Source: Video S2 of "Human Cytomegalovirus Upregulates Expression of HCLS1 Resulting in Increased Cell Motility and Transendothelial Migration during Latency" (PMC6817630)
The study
The authors use primary human CD14+ monocytes to study HCLS1, a haematopoietic, cortactin-related protein that binds F-actin, and test its role in cell behaviour during latent HCMV infection.

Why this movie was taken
It belongs to a set of Cellomics time-lapse recordings used to track single monocytes. In the GFP set, monocytes were electroporated with a plasmid expressing GFP alone (control) or HCLS1-GFP, and imaged at 24 h after electroporation. If this is the GFP video, green is GFP alone, marking an electroporated cell and no particular structure. There is one fluorescence panel on a black background, with no printed clock or scale bar. The frame interval, duration and scale are not given in the text available.

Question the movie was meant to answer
How, if at all, does the labelled monocyte change position over the recording?

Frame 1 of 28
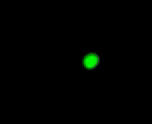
A single primary human CD14+ monocyte lies alone in an otherwise empty field about ten cell diameters wide. It is most likely one that took up a GFP plasmid by electroporation about a day earlier, although the file could instead show a latently HCMV-infected monocyte marked by its viral reporter. Free GFP diffuses through cytoplasm and nucleus, so it would report where the cell body is without marking actin or any organelle.

In other work, human monocytes moving on flat surfaces throw out broad actin-driven protrusions, then become compact or comma-shaped again, and Rho signalling retracts the tail (PMC4848558). HCLS1, the haematopoietic homologue of cortactin, binds F-actin and the Arp2/3 complex and stabilises branched actin networks (PMC4344232). The study asks whether it alters the behaviour of latently infected cells, and a GFP-alone cell would supply the baseline against which HCLS1-GFP is judged.

At the start the monocyte is compact and slightly oval, its long axis about 15% longer than its short one, with a strong signal that thins at its margin and no resolved lamella or trailing uropod. It therefore shows no clear front–back polarity, which fits a resting or weakly adherent cell, or the compact phase of a moving one. Coarse sampling and near-saturated signal could hide thin ruffles, and one frame cannot show whether it is moving.

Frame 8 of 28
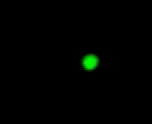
The monocyte has shifted by just under a tenth of its diameter and become slightly less oval, its long axis now about 9% longer than the short one. The movie holds one unchanged image of the cell until frame 8, so these are two sampled positions, and the path between them was not recorded. Signal has thinned along one edge and filled in along the opposite edge and one flank. That pattern fits a small displacement of the whole cell better than spreading, in which the margin would advance on several sides without retreating elsewhere.

No lamella or trailing uropod appears, so the cell gives no sign of polarised crawling at either time point. Human monocytes in other work alternate broad protrusions with compact shapes (PMC4848558), so a brief protrusion could have come and gone unseen. Alternatively, a loosely attached cell rocked or was nudged. With no neighbouring cell as a reference, stage drift could also produce so small a shift. Total signal is about the same, so there is no sign that the cell has lost its cytoplasmic contents.

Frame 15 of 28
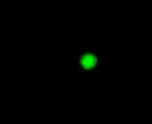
The monocyte has shifted again as a compact body, by roughly an eighth of its diameter, and has turned almost a right angle from its previous step. It has also become nearly circular, its two axes within about 5%. As before, one image is held until frame 15, so this is a third sampled position. The margin retreats on one side and advances by a similar amount on the opposite side, with no clear change in area. This strengthens the earlier reading of whole-cell displacement over spreading.

A stable front would usually keep successive steps roughly aligned, and polarised leukocytes elongate; this cell does neither, and no lamella or uropod is resolved. The monocyte is therefore probably rocking or sliding on weak adhesions, though short protrusion–retraction cycles between the sampled points could look the same. Stage drift or medium flow also remains possible. The cell's edge is softer than before with almost unchanged total signal, which suggests slightly poorer focus and not a thinning margin. That retained signal argues against gross loss of cytoplasmic contents, but near-saturation would hide modest dimming.

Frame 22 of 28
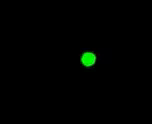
The monocyte has moved again while staying rounded, by roughly a seventh of its diameter and about 65 degrees off its previous step. One side has advanced and the opposite one has withdrawn, and no lamella or uropod is resolved, so there is still no visible sign of polarised crawling. The image was again held unchanged until frame 22. Rocking or sliding on weak adhesions remains likely, with drift unexcluded.

The other change is at the periphery: the dim, graded fringe has given way to a steep, bright edge, while the main body's width stays nearly the same. Sharper focus is the simplest explanation, because blurring this cell slightly reproduces its earlier appearance and its total signal has risen only about 4%. Contraction of a thin margin by cortical tension could add to it but is not needed, and the steeper edge does not in itself report actomyosin activity or new GFP synthesis. In this sharpest view the cell is almost perfectly circular, so the loss of its earlier oval shape is not just a product of blur.

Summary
This monocyte, most likely expressing free GFP from an electroporated plasmid, stayed compact and almost in place, with no resolved sign of polarised crawling. The movie holds only four distinct images of the cell, at frames 1, 8, 15 and 22, each repeated for seven frames, so it samples four positions and shows nothing in between. The cell shifted just under a tenth of its diameter, then about an eighth, then about a seventh, turning about 85 and then 65 degrees. Opposite margins advanced and withdrew together, so the whole cell was displaced without measurable spreading. It began slightly oval and became almost circular, its long axis falling from about 15% to 3% longer than the short one. Its edge softened up to frame 15 and was sharp at frame 22, a change that focus alone can explain. It retained its label throughout. Rocking or sliding on weak adhesions is the likeliest cause of the shifts, though drift could contribute. The interval between images is unknown, so no speed can be given.

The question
Partly answered. The labelled monocyte stays close to its starting place. Its distance from the start grows at each sampled point, from about 0.09 to 0.16 to 0.21 of a diameter, but its changes of direction make this little more than half of its summed steps. Frames 23–28 repeat the last position. The position change is visible, but its cause is not, because no neighbouring cell is available to exclude drift or recropping. Drift is a real concern: in another movie of this study, where neighbours are visible, the whole field shifts between time points by up to about 6% of the labelled cell's diameter. The labelled monocytes in the two other movies move farther, about a quarter to more than one diameter per sampled step, and change shape; this cell is the least mobile of the three. Their conditions could not be matched with certainty, so with one cell each this does not show an effect of HCLS1 or of infection.

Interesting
First, the cell loses its slight elongation and becomes round. It may have weakened its adhesions or lost a residual polarity, perhaps while recovering from electroporation. Confidence is low to moderate: the sharpest image is the roundest, so blur does not account for it, but the change is small. Faster imaging with an actin reporter and a membrane dye, with and without integrin blockade, would test this.

Second, the small steps change direction each time. This could reflect weak tethering, brief protrusions that fail to establish a stable front, or drift. In other work human monocytes on flat surfaces flutter, alternating broad protrusions with compact shapes, and travel at about 4 µm/min toward a chemoattractant (PMC4848558), so four samples could miss whole cycles. Confidence is low. Fixed beads and intervals of seconds to a minute would separate these causes.

Third, no front–back polarity appears at any sampled point. The monocyte may be resting, poorly adherent or still recovering from electroporation. Confidence is moderate at this resolution, since thin ruffles could be missed, although another movie of the study does resolve an elongated labelled monocyte at similar sampling. Unelectroporated, dye-labelled cells could be compared on fibronectin or ICAM-1, with and without chemokine.

